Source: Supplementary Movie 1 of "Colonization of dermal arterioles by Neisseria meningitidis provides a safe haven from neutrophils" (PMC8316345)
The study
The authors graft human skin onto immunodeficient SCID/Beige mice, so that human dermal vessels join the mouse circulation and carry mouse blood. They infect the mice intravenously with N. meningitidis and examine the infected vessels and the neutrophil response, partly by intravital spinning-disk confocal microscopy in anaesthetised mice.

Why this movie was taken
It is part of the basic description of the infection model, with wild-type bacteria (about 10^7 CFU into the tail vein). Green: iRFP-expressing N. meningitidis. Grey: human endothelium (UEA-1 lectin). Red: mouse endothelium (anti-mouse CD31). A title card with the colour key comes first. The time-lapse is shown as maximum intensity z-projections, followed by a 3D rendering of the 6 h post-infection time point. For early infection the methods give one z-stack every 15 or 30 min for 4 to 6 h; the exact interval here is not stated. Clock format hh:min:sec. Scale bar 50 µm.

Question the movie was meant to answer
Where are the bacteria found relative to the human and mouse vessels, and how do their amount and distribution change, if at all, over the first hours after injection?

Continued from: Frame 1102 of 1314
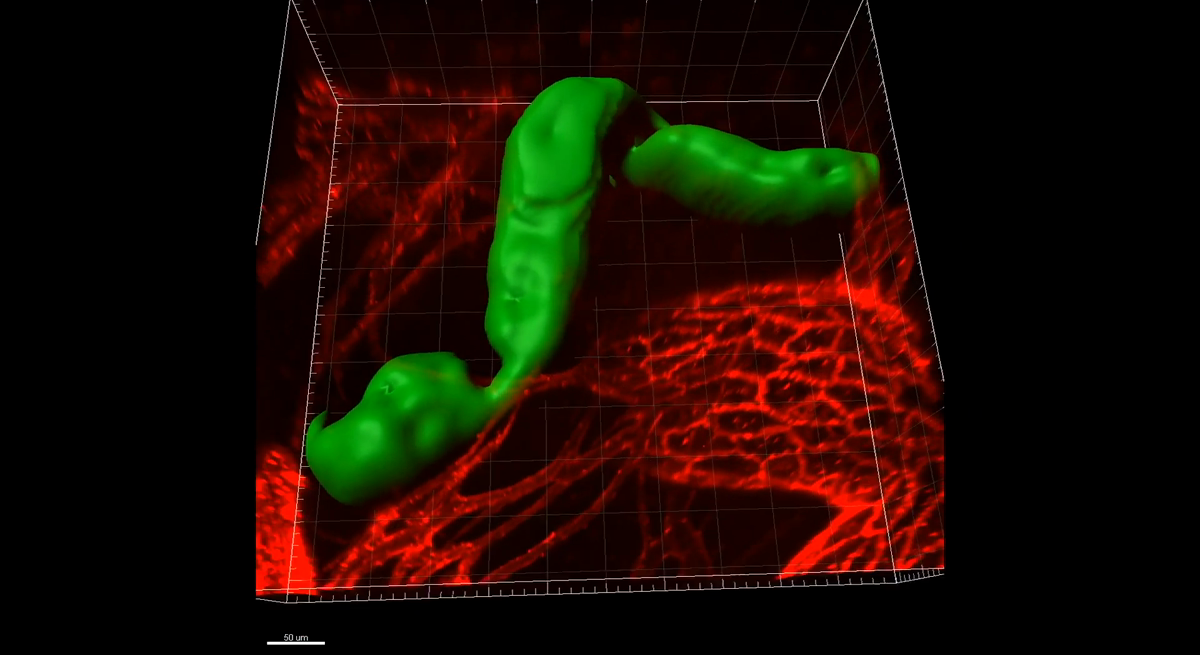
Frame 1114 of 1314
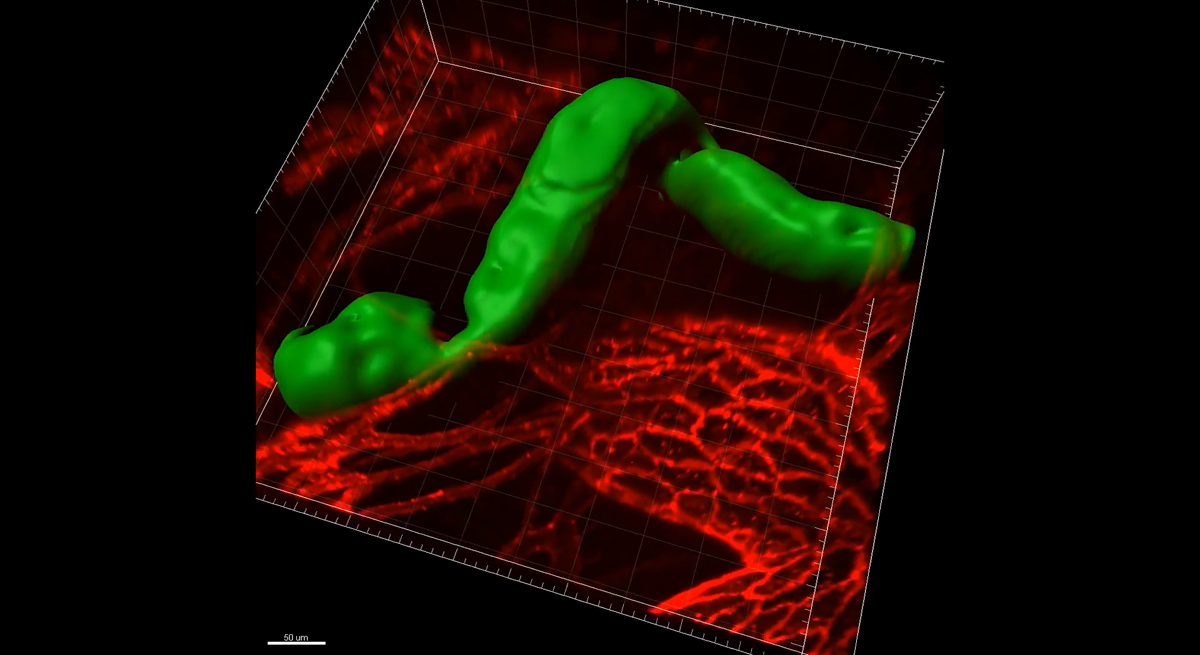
*N. meningitidis* shows no growth or clearance, as this is still the 6 h volume being rotated, but the new angle clarifies how closely the two vascular beds lie. One mouse branch runs along the flank of the colonised human vessel to the narrow bridge, and a fainter CD31 strand crosses the adjoining lobe into the notch. Mouse capillaries therefore probably hug the human vessel here, yet carry no traced bacteria, which makes poor delivery to this area a less likely reason for their sparing, though their own perfusion is not shown.

At the sharp bend, the outer shell of the near limb now tapers to meet the far limb, further supporting one continuous vessel, although overlap along the line of sight remains possible. Mouse strands also overlie the far limb's end beside the wide mouse vessel; this could be a human–mouse junction or a simple crossing.

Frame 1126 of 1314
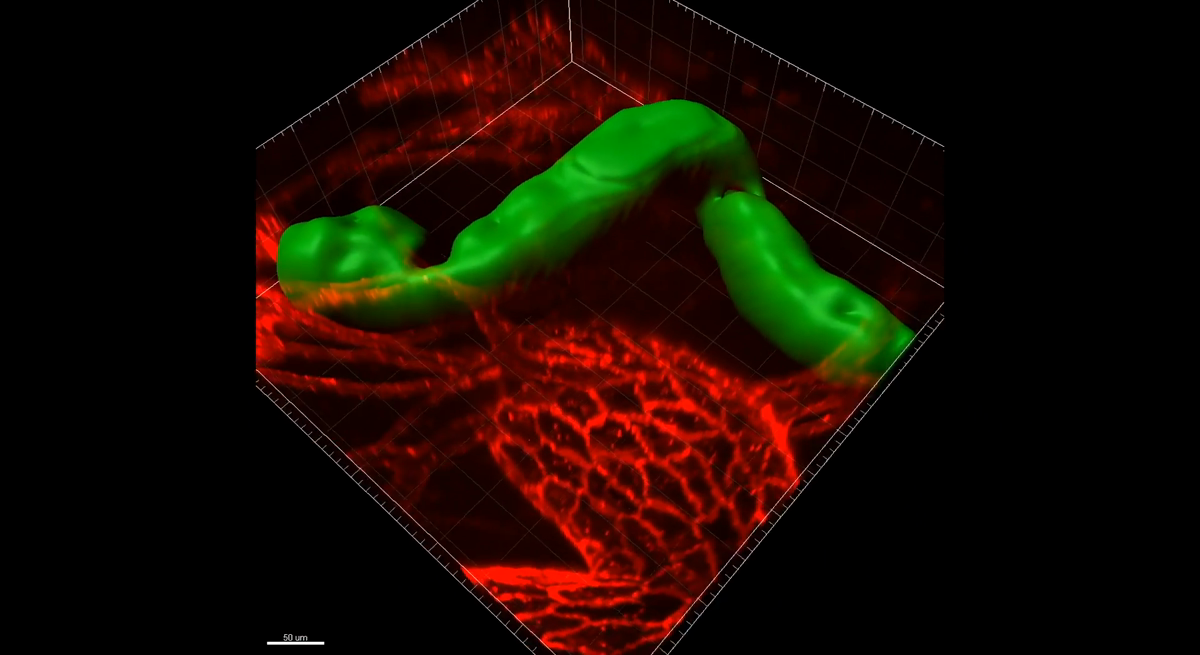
*N. meningitidis* neither grew nor was cleared here, as this is the same 6 h volume still turning, but the new angle changes how the narrow midway bridge should be read. The traced bacteria below the notch now show a deep flank, with the mouse branch running along it. The bridge is therefore less uniformly thin than I described: it is probably a curved sheet of bacteria along one side of the human vessel. This favours a continuous vessel with uneven coating or detection over a pinched one, though it cannot exclude compression.

At the far limb's end, mouse strands from the edge of the wide vessel overlie the traced mass throughout the turn. That makes close apposition more likely than chance overlap, but no shared lumen is shown.

CD31 puncta move with the mouse cell borders, so they probably belong to that wall, perhaps as internalised antibody or attached platelets, which also carry CD31.

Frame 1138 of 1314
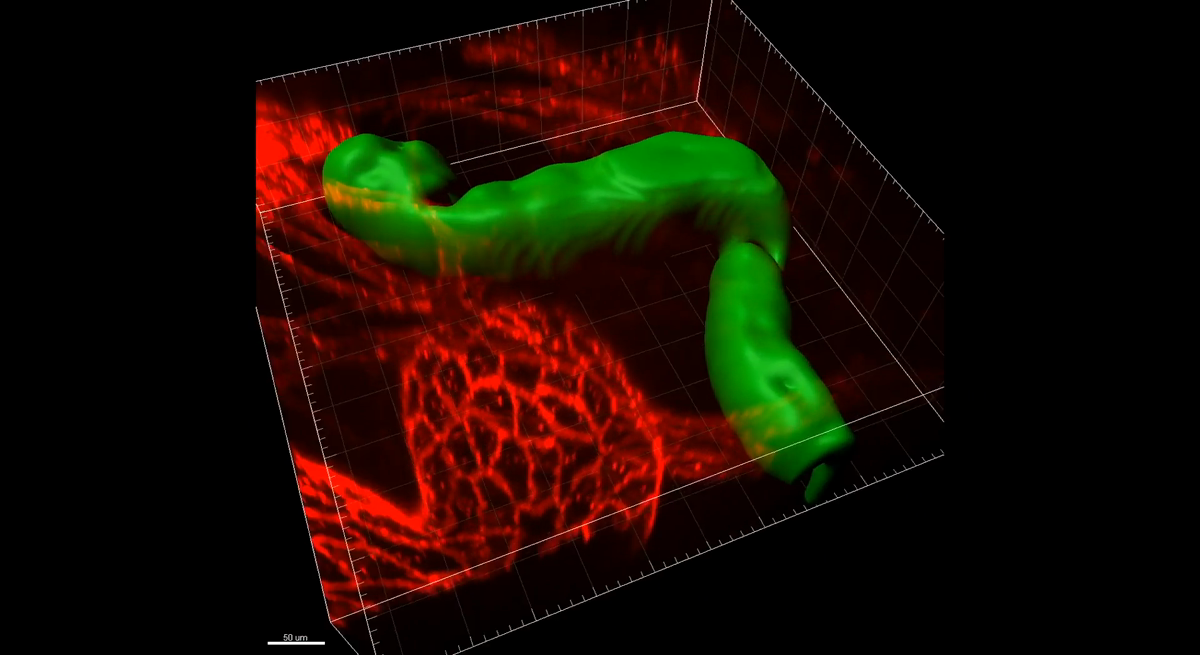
*N. meningitidis* neither grew nor was cleared here, as this is still the 6 h volume turning, but the mouse vessels' connections are clearer. The thin branch at the bacterial bridge descends as paired CD31 lines to the upper edge of the polygonal mesh, so it is probably a side branch of the wide mouse vessel. Both lack traced bacteria; if they carry the same blood, their sparing fits endothelial selectivity better than one unperfused capillary.

The mesh also meets the vessel of elongated cells at a sharp corner, probably a branch point. In other vessels, endothelial cells elongate under strong steady flow and stay polygonal under slower or disturbed flow, so shear may differ between them, though vessel type could also explain it.

The far limb's end, now facing us, shows a dark hollow and a detached sliver where it meets the volume's edge. Bacteria may line the wall there, but a clipped surface looks hollow too, so an open lumen is not shown.

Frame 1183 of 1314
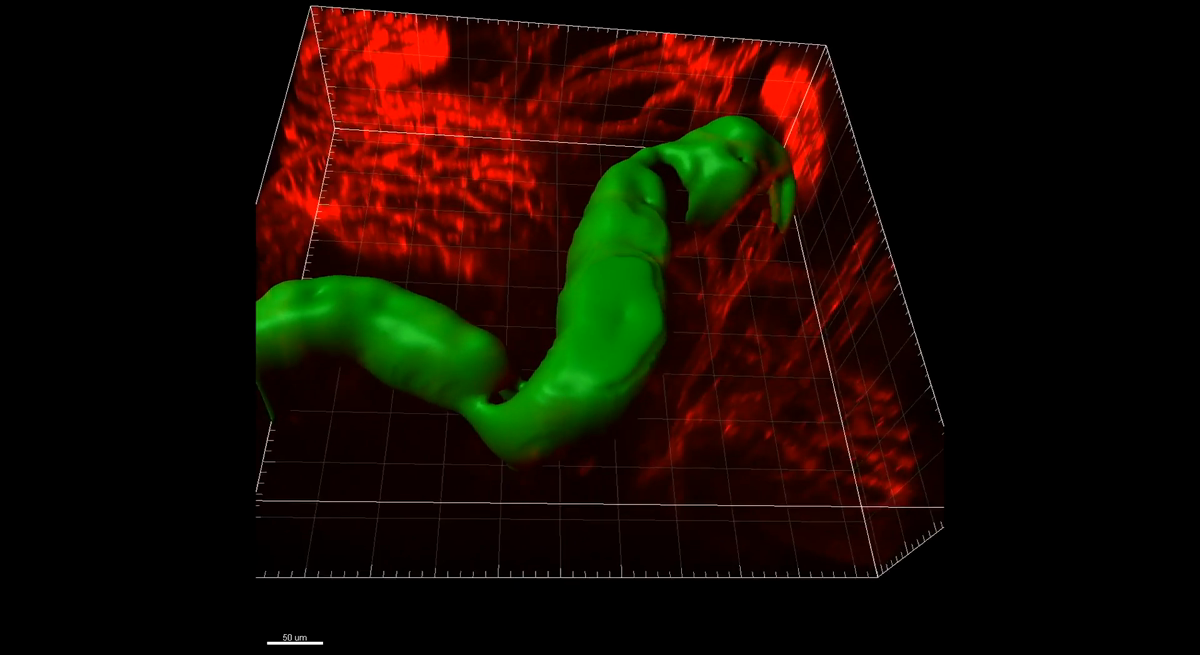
*N. meningitidis* neither grew nor was cleared here, since this is the same 6 h volume swung round to the opposite side, but the sharp bend is now resolved. The gap I described there is incomplete: a thin neck of traced bacteria joins the two limbs at the outer edge, with small fragments in the cleft. This supports one continuous human vessel, with bacteria sparse or poorly detected across the rest of the bend. The midway notch likewise opens beneath a thin arch, and the lobe beyond it looks like a partial shell. Uneven coating of the wall is therefore likely, although the surface threshold and signal lost with depth could carve similar openings.

The mouse strands that overlay the far limb's end no longer cross its visible face, so they probably run along one side rather than encircling it. That weakens my case for a junction there. The wide mouse vessel stands apart across a dark space, still without traced bacteria; its flattened, banded mesh reflects oblique viewing, not altered endothelial cells.

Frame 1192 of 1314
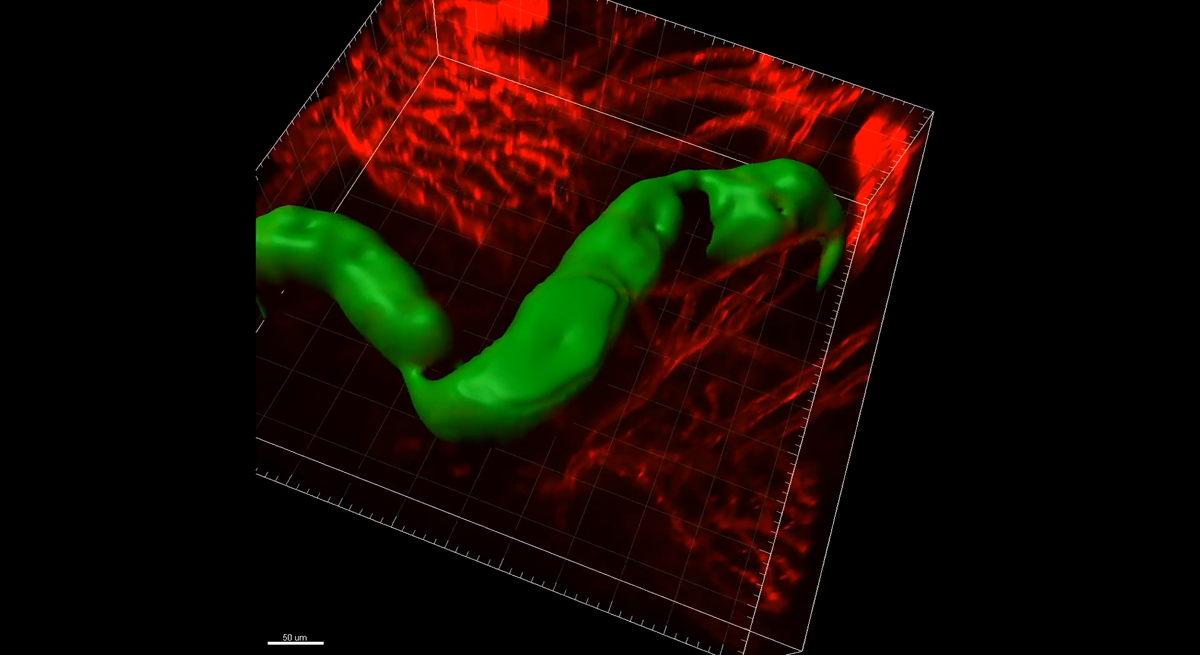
*N. meningitidis* neither grew nor was cleared here, since this is the same 6 h volume turning to a less oblique view, but contacts between the two vascular beds are easier to follow. A faint mouse CD31 strand follows the crease encircling the colonised human vessel between the sharp bend and the arch, then continues into a branched mouse network alongside. A second strand skirts the open edge of the lobe beyond the arch. The mouse branches may indent the human vessel, or the bacteria may simply be sparser there; without UEA-1, the wall itself cannot be checked. These branches still carry no traced bacteria, though the surface omits small foci.

The thin strip at that lobe's outer end now joins it at the top, so the lobe is probably an incomplete shell, with clipping or lost signal still possible. The mouse mesh regains its polygons, confirming that its banding came from viewing angle.

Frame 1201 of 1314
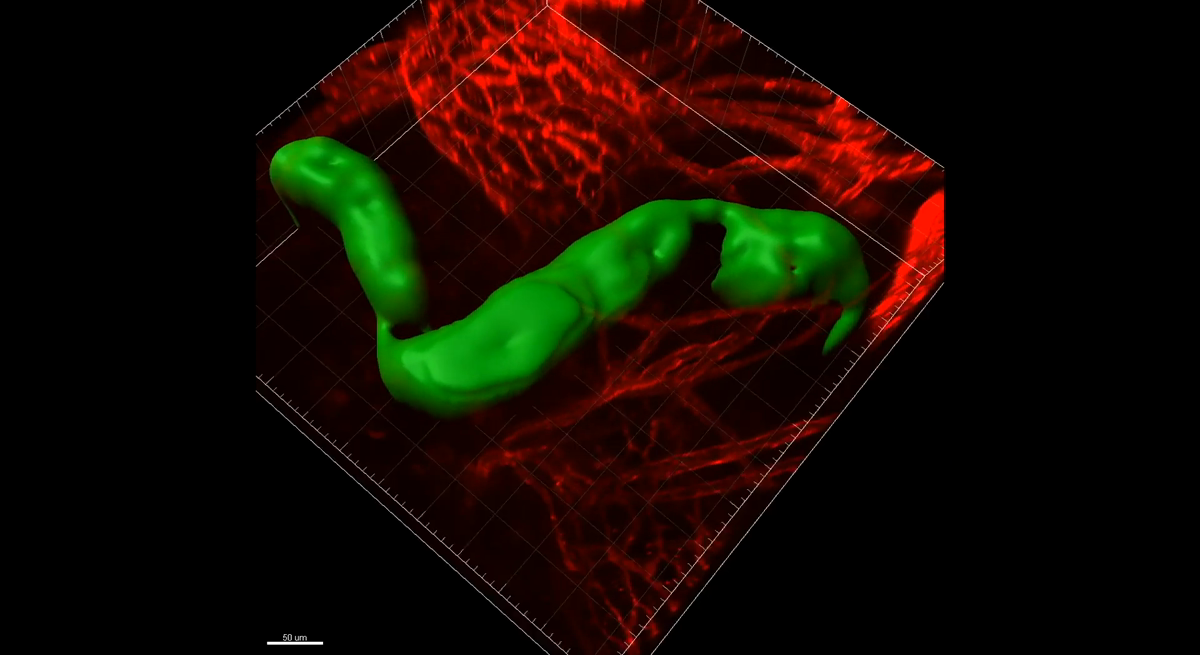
*N. meningitidis* neither grew nor was cleared here, as this is the same 6 h volume still turning, but one mouse branch is better resolved. The CD31 strand in the crease and the one skirting the lobe, which I described as two, now look like a single branch: it leaves the crease, spans the open side of the arch and passes below the lobe toward the bright mouse vessel at the volume's edge. It runs close to the colonised human vessel at several points without any traced bacteria, although the surface omits small foci and flow in the branch is not shown.

Nearby mouse branches appear as paired CD31 lines, probably the two walls of small vessels. The far limb's end, hollow from the other side, looks rounded here beside its thin sliver, which fits an uneven coat of bacteria but could also reflect clipping at the volume's edge.

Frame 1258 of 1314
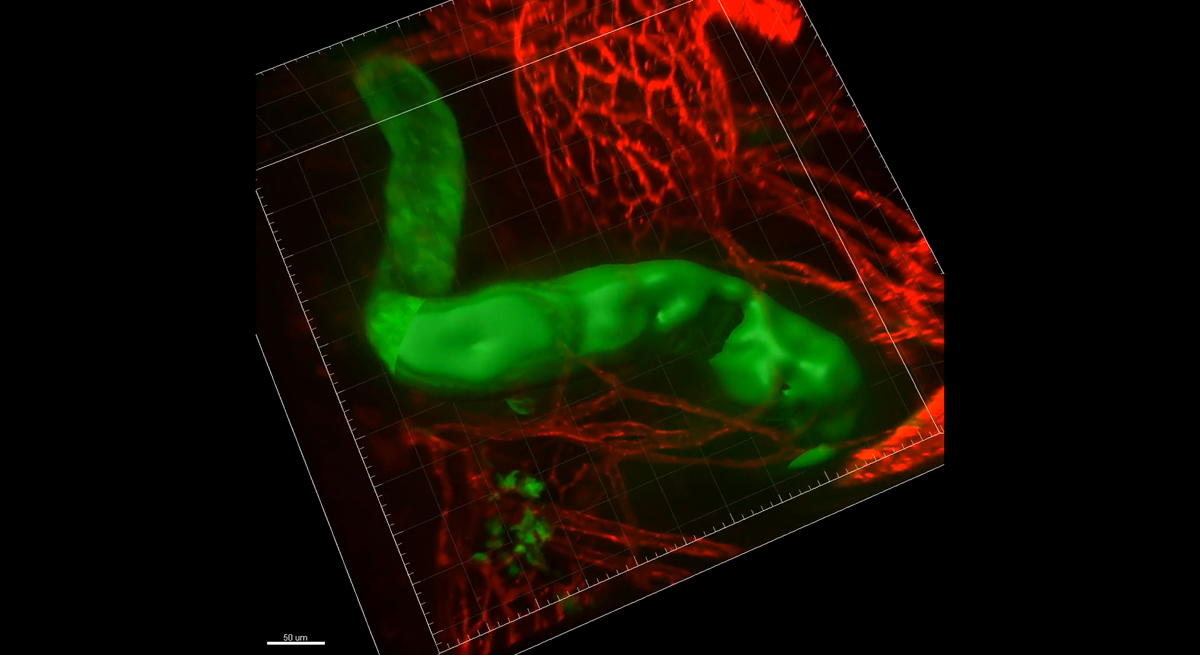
*N. meningitidis* neither grew nor spread here, since this is the same 6 h volume, but the raw iRFP signal is back and the traced surface is being peeled away from the far limb. The bacteria there form a mottled tube that runs into the near limb around the sharp bend, where the signal is bright and unbroken. The cleft I described at the bend was therefore mostly made by the surface threshold, and one continuous colonised human vessel is now the better reading. The mottling may reflect uneven packing of bacterial aggregates, though wall and lumen cannot be told apart in this view.

Under the midway arch only a weak iRFP haze appears, so bacteria there are probably sparser or their signal is lost with depth.

The small clusters return among the mouse branches as rounded bodies of roughly 10 µm, much larger than single meningococci. They are probably aggregates in the tortuous human microvessel, since during the time-lapse they arose and enlarged along the loops that UEA-1 had outlined at the start. Bacteria-laden phagocytes in or beside that vessel remain possible; autofluorescent cells are unlikely, because no such signal was present at the outset.

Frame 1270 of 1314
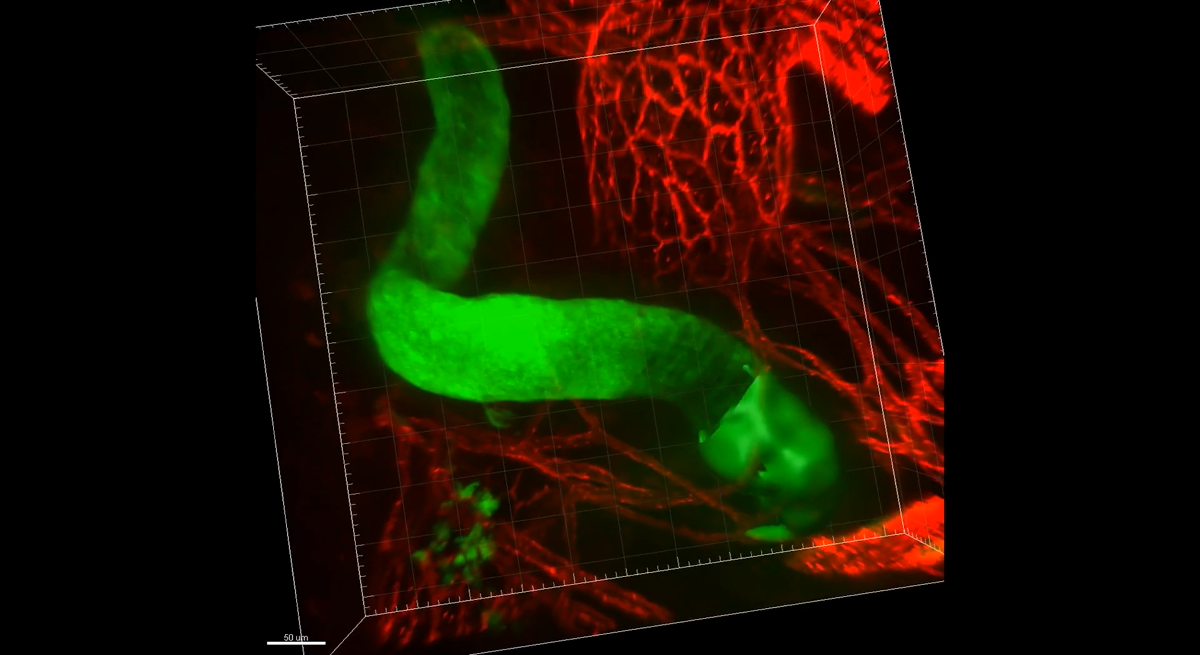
*N. meningitidis* neither grew nor was cleared here, as this is the same 6 h volume, but the raw iRFP uncovered along the near limb shows bacteria across the former notch. Dim, mottled signal continues there at nearly the full vessel width and curves into the lobe that is still traced. My narrow bridge and arch were therefore mainly products of the surface threshold, and a pinched vessel is now unlikely. The weaker signal could mean a thinner coat or light lost with depth.

Small dark patches in this coat may be gaps between bacterial aggregates or endothelial cells bulging into them, but wall and lumen remain unresolved.

The iRFP falls by up to about a fifth along nearly straight lines midway along the limb. Bacterial density rarely changes so sharply, so joined image fields, uneven detection or the rendering itself may contribute, and local brightness at 6 h remains a poor guide to how densely bacteria are packed. Adjacent mouse branches remain without an obvious bacterial coat.

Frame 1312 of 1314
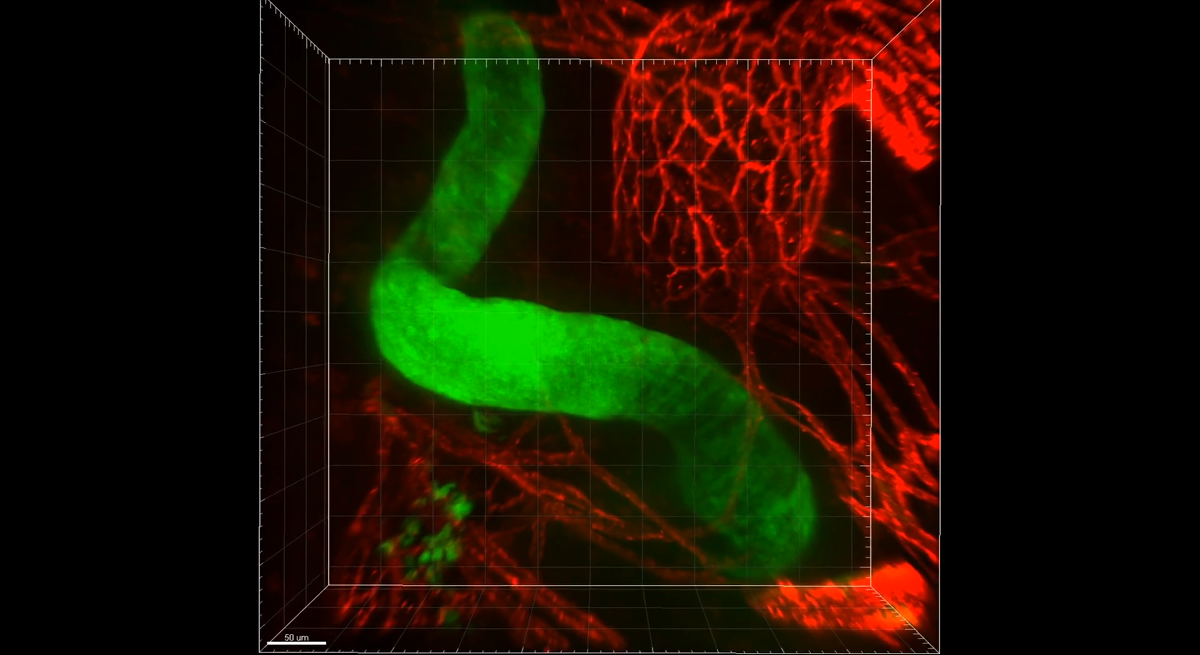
*N. meningitidis* neither grew nor was cleared here, as this is the same 6 h volume, but with the last traced surface removed the raw iRFP shows one colonised human vessel, continuous from the far limb to the edge beside the bright mouse vessel. The "incomplete shell" and detached sliver I described were therefore mainly products of the surface threshold. Bacteria there are dim and mottled, with oblique dark streaks and a brighter patch near the end, so the coat is probably uneven, though depth and slice spacing could contribute.

The mouse branch from the wide vessel crosses this dim segment and joins strands on its other side, with no bacterial coat of its own. The small clusters, probably in the tortuous human microvessel, remain patchy, and a small tuft beneath the near limb may mark a human side branch.

Overall, the movie shows sparse capture, early enlargement of the captured foci, then near-complete cover of one wide human vessel and partial colonisation of a second, smaller one, with no separate foci on the mouse vessels and no visible net clearance. It shows wall lining with an open interior up to 04:00, but not receptor use, later lumen blockage or neutrophil action.

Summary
Human dermal vessels in the graft carry mouse blood, so human and mouse endothelium can meet the same circulating *N. meningitidis*. At 00:00 and 00:15 neither wall held detectable bacteria. The first iRFP specks appeared on one human vessel, about 80 µm wide, at 00:30, then about a dozen foci by 01:30 and about 40 by 02:15, pointing to repeated capture from the blood. Captured foci were already enlarging from 01:15, their area doubling in roughly 25 min, probably by division plus reseeding; similar doubling is reported for other graft vessels [PMC12711198]. From 03:00 they merged into plaques. By 04:00 bacteria lined the wall around a still-dark interior. Gaps on both limbs around the sharp bend closed by about 05:00, and the downcurving part, seeded since about 02:00 to 02:30, filled in by 05:30. A tortuous human microvessel nearby gained its first clear foci by about 02:00 and was still patchy at 6 h. Signal brightened everywhere to 6 h, although saturation, depth and possible gain changes limit what that says about density.

The 6 h rendering added no time. It showed a winding colonised tube separate from the mouse network. Gaps in the traced surface came mainly from its threshold, since raw iRFP ran through them. In other work, bacteria in this graft model associated only with human vessels [PMC3554624] and type IV pili bind human endothelial receptors, which could explain the selectivity; this movie does not test that.

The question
The bacteria were found on human vessels: mainly one wide vessel and, more sparsely, a tortuous microvessel. Neighbouring mouse vessels showed no foci of their own, only overlap where they cross the human vessel. Bacteria rose from undetectable to near-complete cover of the wide vessel within about 5 to 5.5 h, spreading from separate foci to merged plaques, with no visible net clearance. The movie answers location and spread clearly for this field (frames 244 to 841, with 1312 for the 3D arrangement), but amount only partly. Signal was partly clipped, imaged depth shifted, and after about 04:15 wall and lumen cannot be separated. UEA-1 was faded out early, so placing clusters in the microvessel relies on its outline at the start, and mouse-vessel flow was not shown. One field cannot show how general the pattern is.

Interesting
1. The tortuous human microvessel was seeded later than the wide vessel and remained patchy, with aggregates near 10 µm that enlarged and partly fused by 6 h. Its smaller wall area, weaker flow or local phagocytes could explain the lag. The later start and patchiness are fairly certain, the location is probable and the cause is a guess. UEA-1 kept throughout, flow measurement and phagocyte labels would separate these.

2. Early plaques lay lengthwise along the human vessel: between 02:00 and 03:15, about 70 to 80% of measurable foci pointed within 30° of its axis, against a third expected by chance, and most central foci did too. Flow may carry progeny downstream before they reattach. Confidence is moderate for the alignment and low for the cause, since elongated endothelial cells or the spread of colonies along them could do the same. Tracking foci every few minutes alongside measured flow, or seeding two differently coloured strains to see whether plaques are clonal, would test it.

3. The wide mouse vessel had polygonal endothelial cells, while the vessel meeting it had elongated ones. Shear or vessel type may differ there, and low shear without bacteria would strengthen the case for endothelial selectivity. The shapes are clear; the cause is a guess. Tracer-bead velocimetry and arterial and venous markers would test it.

